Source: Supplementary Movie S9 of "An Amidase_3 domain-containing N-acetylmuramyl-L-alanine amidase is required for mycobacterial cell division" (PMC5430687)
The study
The authors delete ami1 (MSMEG_6281), which encodes an N-acetylmuramyl-L-alanine amidase, a peptidoglycan-remodelling enzyme, in Mycobacterium smegmatis, and examine growth and division of the mutant.

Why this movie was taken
To follow live Δami1 mutant cells with a dye for the cell envelope. Bacteria grow in a microfluidic device in flowing Middlebrook 7H9 medium and are imaged with a 100x objective every 10 or 15 min. FM4-64 (0.2 µg/mL) is described as a membrane stain; the related figure shows it only in its last two frames, so it may be present only late in the movie. The colours are not explained: red is probably the transmitted-light image and green probably FM4-64. Single panel; the printed clock appears to be hours:minutes, starting at 00:00, and its last reading is hard to read. Green scale bar: 2 µm according to the movie legend, although the related figure gives 5 µm.

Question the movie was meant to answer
How do Δami1 cells grow and divide over time, and what does the envelope dye label?

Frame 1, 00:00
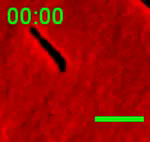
A single Δami1 *Mycobacterium smegmatis* rod is starting its lineage in flowing medium, before any division has been recorded. In wild-type mycobacteria, other work shows that the rod elongates by inserting peptidoglycan, arabinogalactan and mycolic acids near its poles, faster at the old pole, rather than along its sides. To divide, it builds a septum across the cell, then hydrolases cut the shared peptidoglycan until the daughters snap apart in a V. Ami1 is an amidase that clips stem peptides off the glycan strands, so its loss might leave daughters joined after septation, or let growth start at unusual sites; the movie can test both.

The cell is unbranched, with one slender end and a thicker, gently bent end. The taper may reflect uneven wall growth or an earlier division, but one frame cannot identify the old pole or show a septum. The rod spans about 1.1 scale bars, roughly 5.5 µm if the bar is 5 µm, which suits this species better than the 2.2 µm implied by the legend. It is dark, probably by transmitted-light contrast, and shows no clear FM4-64 signal, probably because dye has not been added, so its membranes and any septa are not yet reported.

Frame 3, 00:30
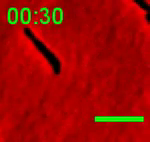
The Δami1 rod has barely elongated in half an hour. Its length increases by at most a few percent, close to what the image can resolve, and it remains unbranched with no clear constriction or separation. A *M. smegmatis* cell doubling about every three hours, as is usual in rich medium, would lengthen by roughly a tenth in this time. This cell is probably still adapting to the device, or adding polar wall slowly early in its cycle. Too little material has been added to tell which pole is growing, or to blame the missing amidase, since a lag after loading would look the same.

The slender and thick ends persist, so the taper is probably a stable feature of the wall. The cell's shift is drift of the field, because the neighbour moves with it. That drift brings more of the neighbour into view, with a sharp angle that could be a bent cell or two daughters meeting in a V. No FM4-64 signal is evident on either.

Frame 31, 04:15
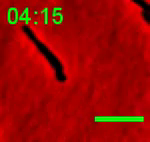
The Δami1 rod is elongating slowly but steadily, and it shows no division after more than four hours by the printed clock. That clock may run long: Movie S8 shows these same cells, matched frame for frame, in 10 min rather than 15 min steps, so less than three hours may have passed and late division cannot be claimed yet. Growth is slow on either clock. The cell has gained about a fifth in length, near 1 µm if the bar is 5 µm, at a fairly even pace, whereas *M. smegmatis* elsewhere divides about every 3.6 h (PMC6978421). The sluggish first half hour therefore looks like this cell's normal rate, not a brief loading lag. Slow growth cannot be pinned on the missing amidase without wild-type cells in the same device.

The slender tip and the segment beyond the bend have both lengthened, while the stretch between them has hardly changed, which suggests wall insertion near both poles. The thick pole no longer ends bluntly but flares to one side, more clearly in the last hour. Its new wall is probably being laid down off-axis, though whether this becomes a bend or a branch is open. No constriction or FM4-64 signal is visible, so an internal septum remains untested.

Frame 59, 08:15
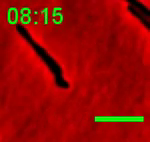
The Δami1 rod slows down as a possible division site appears at mid-cell. It adds a little over 1 µm in all (if the bar is 5 µm), but most of that comes before about 06:30, at roughly 0.4 µm per printed hour; afterwards the rate falls to about 0.15 µm per hour. Both poles contribute early, since the slender pole lengthens while the middle stretch hardly changes, which supports wall insertion near both ends. The later slowing could mean that the cell is switching its wall synthesis from its poles to a septum, but nothing here reports synthesis.

A slight mid-cell notch appears by about 06:15, where growth starts to slow. It lasts for more than an hour and then becomes shallower without deepening into a furrow. It may mark an early division site; without FM4-64 signal a septum remains unreported.

The flare at the thick pole has become a short foot turned sharply from the segment behind it. With only one advancing tip, this now looks more like redirected growth than a true branch. Losing Ami1 could disturb where new peptidoglycan is inserted, but local wall damage or contact with the device could also misdirect it. One limb of the neighbour has advanced alongside its partner, by growth or by being pushed, so the chamber probably supports growth.

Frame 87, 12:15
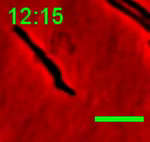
The Δami1 cell is releasing envelope material from its mid-cell notch. A low-contrast strand emerges there at 08:30, reaches about 2 µm by 09:45 and curls to nearly 5 µm by 12:15 (if the bar is 5 µm). After about 09:45 its blob-like free end stays almost still while new loops appear between it and the rod, so the material is added from the cell side; caught debris or a growing branch would not do this. The notch persists, and a faint shoulder appears on the opposite flank. Together they suggest a septum at which wall or membrane is being shed to the outside, perhaps because it is not taken apart normally without Ami1. The composition of the strand and the septum itself are still unlabelled.

Elongation stays slow until about 10:30, then rises to roughly 0.5 µm per printed hour. The redirected pole takes most of the new wall: the turned foot nearly doubles in length and extends as a straight, slender rod, while the opposite pole gains less and the thick segment behind the foot hardly changes. The relocated elongation machinery therefore probably works normally along its new axis. The total gain is again roughly 1 µm, and no daughters have separated by twelve hours. Both neighbouring limbs advance alongside each other, probably through growth.

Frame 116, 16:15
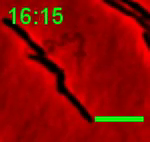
The Δami1 cell has opened a new growth site at mid-cell while its lineage grows much faster. The flank shoulder, across the rod from where the strand emerged, sharpens into a thin spur from about 14:00 and exceeds 1 µm if the bar is 5 µm, beside the deepening notch, where the two halves become offset. The strand also gains loops at its root, so one site sheds envelope and builds a tip. Septation has therefore probably occurred there. An uncleaved septum could hold the halves together while the lower half's new pole grows sideways, as expected without Ami1. Wild-type cells in Movie S1 also slide new poles past a touching sister, however, so the shape alone does not reveal the loss, and a branch in an undivided cell is still possible. In wild type, a new pole grows slowly for about three hours before it speeds up (PMC6978421), which could explain why the spur follows the strand by hours.

End-to-end length rises by about 4.5 µm, against about 1 µm in each earlier interval, so slow growth is not a fixed property of this mutant. The redirected pole more than doubles its length and the slender pole gains about half as much. The neighbour shows another diverging limb, so its lineage also appears to be growing. No FM4-64 signal appears.

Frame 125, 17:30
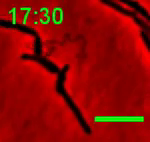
The Δami1 lineage has opened a second lateral growth site, at the old bend between the mid-cell segment and the segment behind the redirected foot. A nub appears there by 16:45 and reaches about 0.8 µm if the bar is 5 µm, while a notch forms beside it. Both spurs extend the axis of the segment on the same side of a notch. This favours new poles formed at septa and growing past a still-attached sister over random branching. The older wall behind the foot can therefore restart growth. The first spur and the redirected pole also lengthen.

Between 17:15 and 17:30 the upper half abruptly bends near an existing slight narrowing and pivots at the first junction, still touching there. That is too fast for growth, so stress was released mechanically, probably by partial wall rupture at another septum, as in V-snapping. Buckling against an obstacle is unlikely, because Movie S8, which shows more of the field around these same cells, finds nothing touching the upper half. Separation is not shown, and no FM4-64 signal confirms the septa.

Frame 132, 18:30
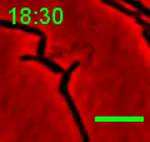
The Δami1 lineage keeps growing at its lateral sites without letting its segments go. The second spur nearly doubles, to about 1.5 µm if the bar is 5 µm, and now runs in a smooth curve into the segment behind the redirected foot. The mid-cell segment meets that pair only through a narrowing neck at its side. This strengthens the reading that the spur is a sister cell's new pole, formed at a septum and growing past an incompletely cleaved junction, although a true branch with a constricted base remains possible. The first spur gains roughly half as much, and the redirected pole extends beyond the field.

The upper bend tightens gradually into a near-corner, and the redirected rod swings by about ten degrees. The slower folding suggests growth is now loading a flexible hinge, probably a partly opened septum; Movie S8 shows nothing pressing on the outer rod from outside this view. The segments still touch, and without FM4-64 signal their membranes cannot be shown to be separate.

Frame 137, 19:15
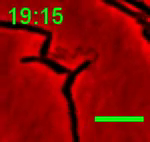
The second spur keeps adding wall at its tip, gaining roughly 0.6 µm (if the bar is 5 µm) to reach about 2 µm, while the first spur gains around half as much. The two sites therefore still advance at different rates, as separate poles would.

The pair formed by the second spur and the segment behind the redirected foot now pivots at the narrow neck. Spur, segment and redirected rod all rotate the same way by roughly 5 to 15 degrees, mostly between 19:00 and 19:15, too quickly for growth alone. This strengthens the view that the pair is one continuous sister cell held at its side by a small wall remnant, since a branch with a broad base should resist turning; flow or contact outside the view may supply the force. The rod also curves slightly, so it is bending as well.

The upper bend tightens more steadily to about a right angle, consistent with continued loading of a hinge. Every junction still touches, and no FM4-64 signal tests whether septa lie there.

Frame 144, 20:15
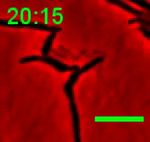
The Δami1 lineage has started a third lateral growth site, this time at the upper bend. A nub passes the corner from about 19:30 and projects roughly 0.6 µm by 20:15 (if the bar is 5 µm), continuing the axis of the outer rod. This supports a partly opened septum there, with the outer sister's new pole growing past the short segment that still holds it; buckling alone would not make a new tip.

At the second junction, the mid-cell segment's narrow neck lengthens by nearly 0.5 µm and looks more like a slender rod. I took it for a small wall remnant, but it is probably this segment's own new pole, still stuck to its sister. Its growth would push the junction outward, which may explain why the sister segment tilts and its kink with the redirected rod sharpens.

The second spur gains about 0.6 µm, the first about half that. The neighbour also puts out a side projection. No segment separates, and no FM4-64 signal appears.

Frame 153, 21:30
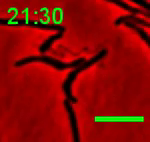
The Δami1 lineage is beginning to resolve into individual cells. At the first junction, a narrow gap opens gradually from about 20:30 between the short upper segment and the mid-cell segment, at most faintly bridged by 21:30. This first visible detachment comes six to seven hours after the spur appeared there, and about twelve hours after the strand began to leave the same site, so separation is slow but not abolished; other hydrolases or growth-driven pulling probably break the remaining wall.

At the second junction, the mid-cell segment's slender end now has its own tip, running beside its sister's spur. Two overlapping poles strongly support sister cells over a true branch.

A fourth site appears below the kink: the redirected rod develops a notch and offset by 20:45, then a hooked tip about 0.7 µm long (if the bar is 5 µm), repeating the pattern. At the third site, the nub no longer projects separately; the short segment lengthens and folds acutely against the outer rod, perhaps growing alongside it. The neighbour's projection lengthens markedly. No FM4-64 signal appears.

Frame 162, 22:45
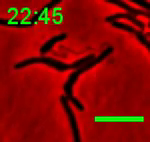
The Δami1 lineage releases another cell. The third junction, at the acute upper bend, breaks between 22:30 and 22:45, about five hours after the hinge first appeared, so the short segment (about 3 µm if the bar is 5 µm) now has two visible ends. In the same step the outer rod, straight until then, swings its freed half away and folds near its middle. That is too fast for growth: probably stored stress snapped the last shared wall, or the rod opened at a septum of its own and levered the junction apart. The break again fits delayed rather than abolished separation.

At the fourth site the hooked tip straightens and gains roughly 1 µm, while the redirected rod's end advances the opposite way past the junction. As at the second site, this favours two sister poles over a branch. There, the mid-cell pole gains about 1 µm along its sister, more than the spur; the first spur nearly stalls. The neighbour's projections lengthen and spread, and no FM4-64 signal appears.

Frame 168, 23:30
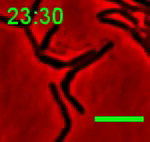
The Δami1 lineage is now splitting faster, with the newest cells parting soonest. At the fourth site, the redirected rod comes off its sister between 22:45 and 23:00, only about two hours after that notch appeared, against seven and five hours at earlier junctions. The two poles then lie parallel with a widening gap, which confirms sister cells rather than a branch and shows that the separation delay varies.

Between 23:15 and 23:30 the mid-cell segment folds sharply near the base of the first spur, swinging roughly 3 µm of rod (if the bar is 5 µm) up toward the outer rod. So fast a fold resembles V-snapping, probably where outer wall ruptured over a completed septum. The spur, formed as a new pole, may thus be becoming a daughter cell. The short segment and outer rod tilt in the same step, so contact or flow could contribute. The redirected rod also develops a bend.

The second junction still holds, and no FM4-64 signal tests for septa.

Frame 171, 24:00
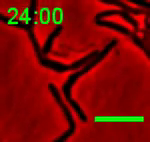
The second junction may now be starting to part, about seven hours after its spur first appeared. A narrow slit appears at 24:00 between the mid-cell segment and its sister's spur, at the end of their overlap nearer the sharp fold, while the rest of the contact holds. This suggests that the walls are peeling apart progressively rather than snapping, but one frame cannot show that separation will last.

The sister cell extends at both ends. Its lower pole gains roughly 0.5 µm and the spur slightly less (if the bar is 5 µm), as does the redirected rod's free pole. These cells therefore remain active after or during delayed separation.

The bend in the redirected rod tightens steadily from about 120° to near a right angle. Growth is probably loading another hinge at a partly opened septum; Movie S8, which shows the rod's far arm beyond this view, finds it ending free, so buckling against an obstacle is unlikely. No new tip emerges there yet, and no FM4-64 signal tests for a septum.

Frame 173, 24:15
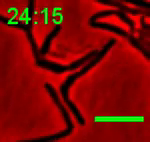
The slit at the second junction persists and lengthens along the overlap between the mid-cell segment and its sister's spur, while contact remains farther out, where the mid-cell pole still lies against the spur. This supports my tentative reading that the remaining wall links between the sisters are peeling apart progressively. Continued growth and bending of the two rods could supply the pull, with other hydrolases weakening the links in place of Ami1.

The redirected rod folds further at its bend, from about a right angle to roughly 70–75°, and its outer arm swings inward by about 20° with a gentle curve. That is only slightly faster than the preceding tightening, so it looks more like continued loading or yielding of a hinge than a sudden V-snap. A partly opened septum remains likely, because Movie S8 shows the outer arm lying free of any obstacle, but no new tip or gap appears and bending of one long undivided cell is still possible. No FM4-64 signal resolves it.

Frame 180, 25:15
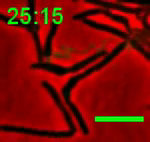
The Δami1 lineage is still building new poles at stalled division sites. A nub emerges at the mid-cell segment's sharp fold by 24:30 and projects about 0.6 µm by 25:15 (if the bar is 5 µm). This supports a septum there, with the mid-cell sister growing past the rod that still touches its flank. The neighbour repeats the pattern: a tip grows past its hairpin corner, which then opens.

At the second junction, the slit now reaches almost to the mid-cell pole, so the sisters have nearly peeled apart. Each end of the sister cell gains roughly half a micrometre, and its spur reaches the neighbour, whose contact may help pry the pair apart. The redirected rod folds steadily to about 55°, still without a new tip.

A faint signal, probably the first FM4-64, appears around 25:00 and strengthens by 25:15 on the curling strand and near cell contacts. The strand is therefore probably lipid-rich shed material. The rods remain largely unlabelled, so their septa are still unreported.

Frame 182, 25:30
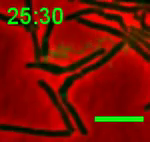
FM4-64 is now reaching the Δami1 cells themselves: a weak signal appears in most rods, while the shed strand and the neighbour's crowded contacts brighten further. A rise this broad within 15 minutes fits dye arriving in the flow and slowly crossing the waxy outer envelope into the membranes; a change in display scaling could add to it.

The label is uneven. The brightest spot touching a cell caps the short segment's lower end, the old first junction, where the root of the shed strand still clings; it is probably released envelope rather than membrane inside the cell. The strongest patch within the cell joined at the second junction lies just below its old kink. This could be a septal membrane, since FM4-64 marks membranes in other mycobacterial work, but no sharp transverse line appears, so extra membrane or overlap at the bend is equally possible.

That cell's spur also narrows slightly near its base, perhaps a new constriction. The redirected rod's fold stays near 55°, its steady tightening at least paused. The nub at the mid-cell segment's fold gains little, and no new separation is clear.

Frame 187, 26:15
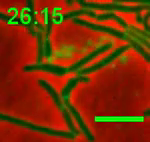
FM4-64 now supports septa at places where the Δami1 cells pinch or bend. As label rises in all rods, the short segment's mid-length neck carries a small bright focus, and the old-kink patch sharpens into a spot at the same site, so a septal membrane there is now likelier than overlap. A weaker spot marks the base of the mid-cell pole. Unresolved membranes or trapped dye could still contribute.

The narrowing at the spur's base was indeed a division site. It becomes offset by 25:45; by 26:15 the spur has a distinct basal end and the thick segment's new tip projects roughly 1 µm past it (if the bar is 5 µm). That is fast for growth here, so rupture and sliding probably helped. The ends still touch, while the mid-cell pole and spur diverge farther at the second junction.

The redirected rod resumes folding, mostly between 25:45 and 26:00, reaching about 40–45°, so its pause was temporary. The nub at the mid-cell segment's fold also lengthens.

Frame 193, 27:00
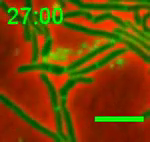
FM4-64 is resolving probable septa within still-continuous Δami1 rods. From 26:30 the dye concentrates into a spot on the spur and a short crossband in the redirected rod, while the old-kink spot narrows to a band. Compact label spanning a rod favours septal membrane over overlap, though dye alone cannot show whether the shared wall has been cut. The redirected rod's band lies away from its fold, so that fold still has no septal evidence; its angle stays near 40°.

Labelled sites also behave as hinges. Mostly between 26:15 and 26:30 the old kink straightens by about 15° as the sister's lower rod and the redirected rod swing round together, too quickly for growth. The short segment bends more gradually at its neck.

At the spur's base, the sister poles extend past each other, increasing their overlap by over 1 µm (if the bar is 5 µm), probably by growth at both poles plus some sliding. They stay in contact, so wall links or surface adhesion may persist.

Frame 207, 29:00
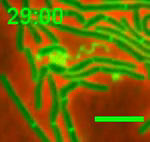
FM4-64 now marks sites in the Δami1 cells that go on to behave as divisions, the strongest evidence so far that the dye labels septa. A band crosses the mid-cell segment by 28:00; between 28:30 and 28:45 the roughly 4 µm arm beyond it (if the bar is 5 µm) swings down by about 60° next to that site, and by a further 10–15° by 29:00, its end still touching. That speed fits V-snapping, probably wall rupture over a finished septum, though the shifting rods beside it may have pushed.

At the short segment's labelled neck, a tip emerges from about 27:45 while the lower part rotates into an arch over the pile of shed strand, under its sister's end, the same growth past a joined sister seen earlier. The strand stays brighter than any rod, so the dye labels released envelope as well as living cells.

The spur, then the mid-cell pole, bends at its dye spot as its tip comes off the neighbour, so released contact probably contributed. Both lengthen, and the thick segment's tip gains over 1 µm. New spots appear in the sister's lower rod and the redirected rod's outer arm, so septation continues while separation lags.

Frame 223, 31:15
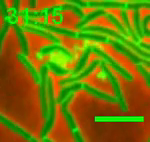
FM4-64 bands in the Δami1 cells keep turning into division sites. At the old kink, where the label narrowed to a band, an offset appears by 29:45. By 31:15 two tips overlap by roughly 1 µm (if the bar is 5 µm), so this was very probably a septum whose sister poles now grow past each other while still attached.

The spur and mid-cell pole bend at their dye spots. The mid-cell pole folds gradually from about 140° to 90°. The spur yields slowly until 30:45, then its outer arm swings another 25° or so by 31:15, probably from rupture of outer wall, although no gap is clear. The redirected rod also hinges at its band.

Crossbands in the thick segment and its lower rod sharpen without parting, fitting septation ahead of separation. Beside the arched segment, two touching rods do part, around 29:45–30:00. One later looks brighter and paler, perhaps from greater dye uptake through a damaged envelope or from tilting out of focus. The brightest structure remains the strand shed from the first septum, piled beneath the arch, so strong FM4-64 label here does not by itself mean a cell.

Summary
A mycobacterial rod elongates by adding wall near its poles, divides by septation, then must cut the shared wall to free its daughters. Here one Δami1 cell grew slowly, with one pole turning off-axis, and almost paused from about 06:30 to 10:30. A notch formed at mid-cell by 06:15, and from 08:30 a strand of envelope material was released from it. Growth then sped up. From about 14:00, tips emerged beside notches, first opposite the strand's exit and later at the old bend, the upper bend and below the kink. They looked like branches, but opposing tips and later partings (20:30–23:00) showed that at least several were new poles of sister cells growing past each other while still attached. Separation came by slow peeling, hinging or abrupt folding. FM4-64 appeared around 25:00, first on the shed strand, reached most rods by 25:30 and resolved into crossbands by 27:00. Some bands became hinges or offset junctions (28:30–31:15). By 31:15 the lineage was a crowded network of rods, many still touching.

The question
The movie answers partly. It shows that Δami1 cells elongate and septate, that one division site sheds a long strand hours before its daughters part, and that daughters stay joined for hours while their new poles grow sideways (16:15, 21:30). Separation is slow but not abolished. FM4-64 labels the shed strand most strongly, outlines the rods and marks crossbands; those that became division sites were very probably septal membranes. The dye labels membrane-like material, so it cannot show whether the strand contains wall, or whether wall was cut. The strand's origin rests on where it emerged, since the dye came some 16 h later. Wild-type cells in Movie S1 also slide sister poles past each other while touching, so that shape is not specific to the mutant; no shed strand is evident there. Timing is uncertain too: Movie S8 shows these same cells in 10 min steps, which would shorten every interval by a third. Without matched or complemented cells, the defect cannot be assigned to Ami1 here.

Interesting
Separation delay varied: six to seven printed hours at the first junction, five at the third, two at the fourth. Backup hydrolases such as RipA, whose loss gives chains and branches (PMC6628586), or mechanical pulling could set it. I am fairly sure of the variation, not the cause; many junctions could be timed under altered flow or with RipA depleted.

The off-axis kink later hosted division: a tip emerged at the original bend by 16:45, and a labelled site at the later kink became overlapping poles by 31:15. Wall curvature might favour septation, or early septa might have caused the bends. I am unsure; FtsZ or Wag31 fusions with a fluorescent D-amino acid, in cells bent by microchannels, would show which comes first.

The strand grew from its root at the first septum for hours, while no comparable strand was clear at later junctions. It may be septal wall and membrane that was made but not recycled without Ami1, or a leak from a damaged site. I am confident that it came from the cell, not of its content; labelling new peptidoglycan and mycolic acids before 08:30, in mutant and complemented cells, would identify it.

